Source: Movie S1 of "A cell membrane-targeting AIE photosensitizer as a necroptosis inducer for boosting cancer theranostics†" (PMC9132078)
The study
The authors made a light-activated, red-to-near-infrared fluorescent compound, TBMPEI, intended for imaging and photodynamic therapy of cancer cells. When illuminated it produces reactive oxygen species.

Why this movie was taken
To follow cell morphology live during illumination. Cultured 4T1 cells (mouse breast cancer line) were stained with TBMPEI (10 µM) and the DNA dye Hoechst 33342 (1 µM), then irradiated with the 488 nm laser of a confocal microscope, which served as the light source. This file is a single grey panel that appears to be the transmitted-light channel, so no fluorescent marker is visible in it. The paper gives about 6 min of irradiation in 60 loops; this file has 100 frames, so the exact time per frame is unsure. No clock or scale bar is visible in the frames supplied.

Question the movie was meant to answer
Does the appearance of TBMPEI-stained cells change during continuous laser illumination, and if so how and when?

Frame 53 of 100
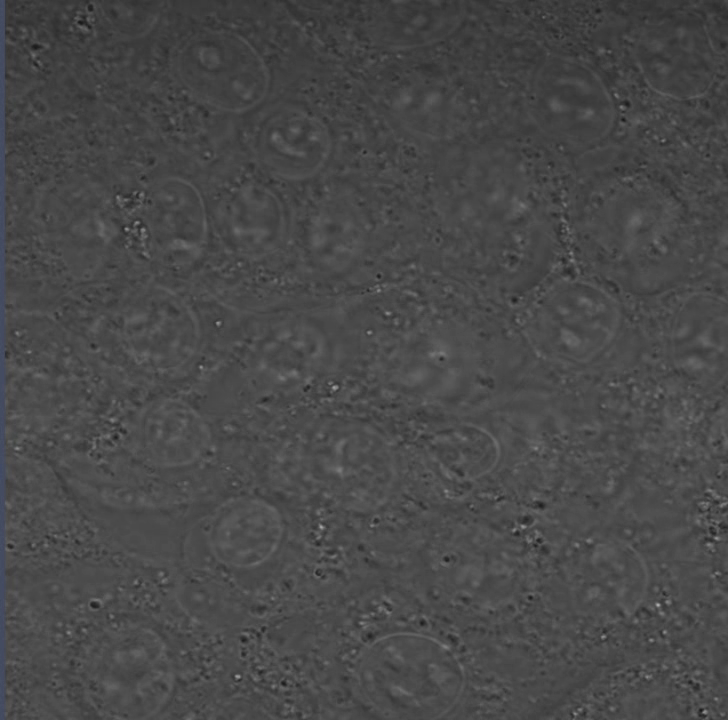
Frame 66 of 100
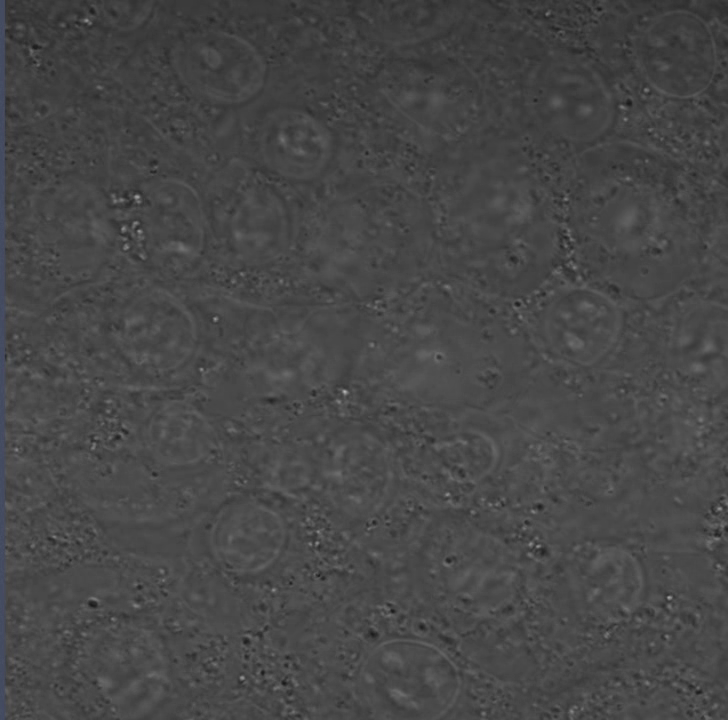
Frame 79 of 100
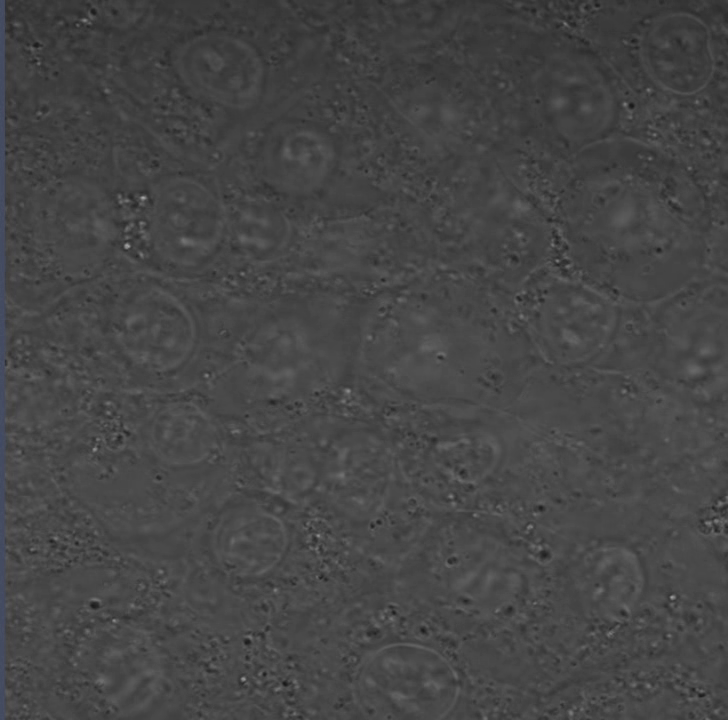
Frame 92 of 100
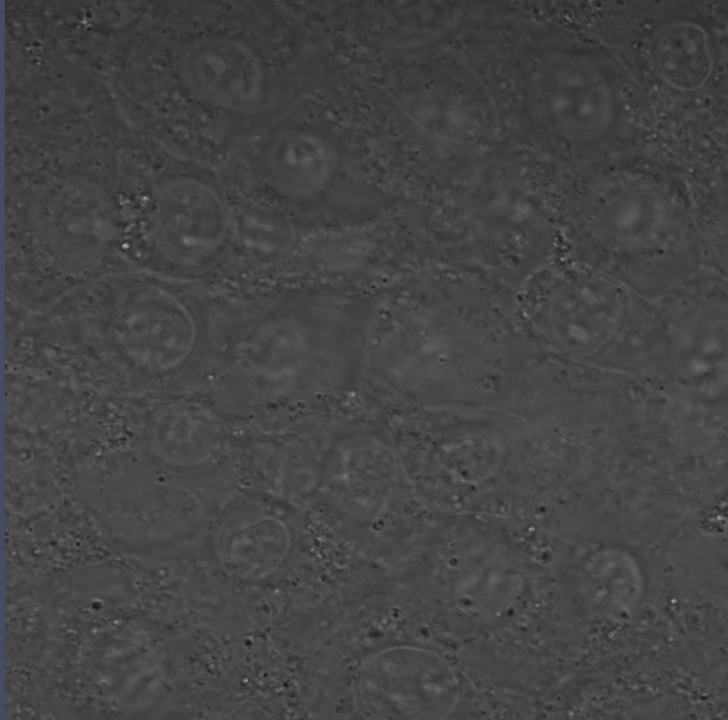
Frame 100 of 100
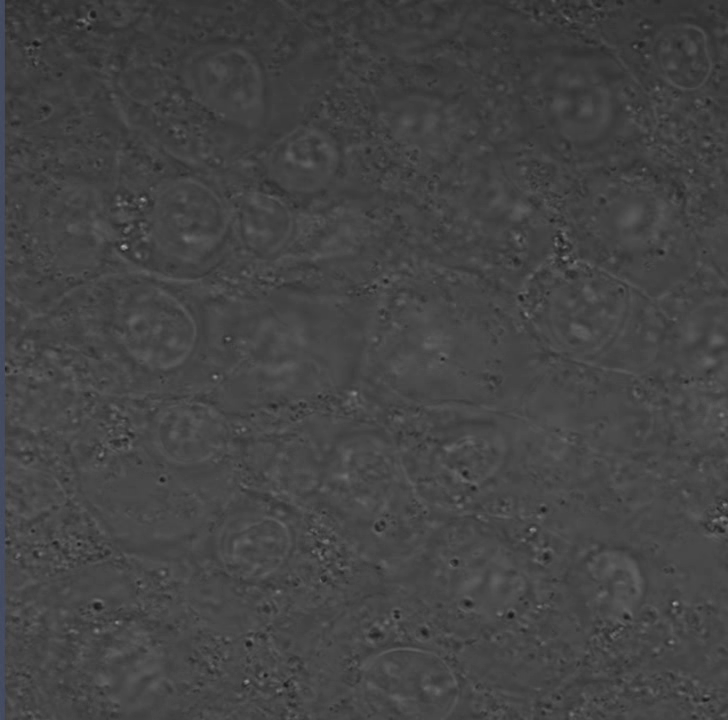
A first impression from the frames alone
Cells that bleb early into free space do not pop, while hemmed-in cells do. Seen: blebs and bulging margins appear first at the lower-left gap (from about frame 24), yet no gap-bordering cell is recorded as deflating suddenly by frame 100. All five abrupt deflations noted (frames 70, 72, 76, 90, 93) are in the upper half, in cells surrounded by neighbours. Inference: a free margin may act as a relief valve, letting membrane separate and expand, whereas a confined cell domes until its membrane tears. The time to rupture in photodynamic injury would then depend on crowding as well as dose. Five events in one field cannot exclude uneven laser dose, dye uptake or field tilt.

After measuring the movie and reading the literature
One cell beside the gap also deflates
Six outlined cells in this light-damaged sheet shrink suddenly, and the first of them borders the empty gap, so this one movie gives no support for the idea that free space keeps cells from popping.

First, what cannot be tested. Whether free space delays rupture needs other treated fields, a membrane-entry dye and matched sparse and crowded cultures; none exists here. The two companion treated movies are the same field in other channels.

The first reader proposed that cells beside an empty gap vent pressure into it while hemmed-in cells burst. The five bursts are real: one-frame jumps confined to one neighbourhood, echoed in nuclear and dye channels, with dye-outlined area falling by 14-25%. The no-dye control gave no jump with the same detector.

The contrast does not hold. Applying one rule to 32 outlined compartments, 6 contract suddenly: 1 of 4 bordering the gap and 5 of 28 others. The gap cell, at the right edge, is the earliest, at frame 56/57: its walls move inward by 2.2 pixels on average, eleven times its usual scatter, with matching changes in all three channels. Even had no gap cell contracted, four cells would show none by chance 42% of the time.

Several measurements go against my reading. The gap cell's step is small, about 7%, and only 65% of its rays move inward, just above my 60% cut-off, against 83-98% in the other five. It could have been pushed by a neighbour, though its area keeps falling. The other three gap cells do not contract, and the upper one spreads outward. Five of six contractions are in the upper half, which I cannot explain. Dye fades least in the lower left, which also starts brightest, so a dose difference is possible. By frame 56 the gap was partly overgrown. Other local jumps at frames 52, 83, 92 and 100 were not shown to be contractions.

That bulging starts at the gap is also not established: rounding and nuclear clearing are visible across the field by frames 22-26.

The best reading is ordinary: photo-damaged cells swell, then lose volume, each at its own time. Seen: the contractions and their places. Inferred: that the membrane fails. Untested: any role for crowding. The source paper reports swelling and loss of membrane integrity but no per-cell timing. The nearest opened paper describes swelling followed by contraction at lysis in pyroptotic macrophages (PMC6294780). Searches found nothing direct on free edges, and this movie does not support such an effect.

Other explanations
1) Relief valve at a free edge. For: 3 of 4 gap cells do not contract, the fourth contracts less, and the upper gap cell spreads outward. Against: 23 of 28 other compartments also do not contract, and the one gap contraction is the earliest of six. About 0.08; cause untested.
2) Uneven dose, dye uptake or tilt. Dye signal remaining at frame 50 relative to 15 is 0.32 upper left, 0.28 upper right, 0.40 lower left, 0.28 lower right. The lower left keeps most signal, as a lower dose there could give; it also starts brightest (32.6 against 26-28). Upper and lower halves do not separate. The 5 upper-half contractions against 1 in the lower half remain unexplained. About 0.25 as a contributor.
3) Artefact (stage, focus, compression). Against: events are local, differ in place and appear in three channels. Under 0.03.
4) The gap cell is pushed or tilted by a neighbour and does not rupture. For: only 65% of rays inward, small step, another jump at (416,329) in the same frame. Against: area stays low and continues to fall. About 0.15.
5) The gap was already partly overgrown at frame 56, so the cell no longer had a free margin. The gap is smaller but still visible at 55 (by eye). Not measured; cannot be excluded.

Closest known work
Nearest opened: PMC6294780 (passages). Single macrophages in pyroptosis swell by up to about 50% over about 13 min and contract after lysis. Same order of swelling then contraction; different cell, trigger and readout (Sytox Green entry, volume), and no test of neighbours in the passages read.
PMC9132078 (source, passages read): swelling and loss of membrane integrity in these cells, no per-cell timing.
PMC8167089 (abstract only): osmoprotectants delay ferroptosis. PMC2247149 (abstract only): culture geometry and photodynamic survival.
Five searches found nothing direct on free edges and photodynamic rupture. What is left as new: nothing supported, only the untested lead below.

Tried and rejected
Dense optical flow in transmitted light gave large spurious shifts, also in control frames 60 and 65; not used. Watershed over-segmented. A check returned no output; the faster a check with the same contraction rule replaced it. A first draft called the jumps at 52, 83, 92 and 100 missed deflations; a check does not support that, so they are now only local jumps. The travelling spot at lower right in frames 12-26 is read as a particle, by its steady path. The gap compartment itself narrows (inward -1.83 px at 39, z -4.6), as it fills.
TESTS THE CLAIM NEEDS AND CANNOT HAVE HERE: other treated fields, membrane-entry dye, z-stacks, sparse against confluent culture at equal dose.

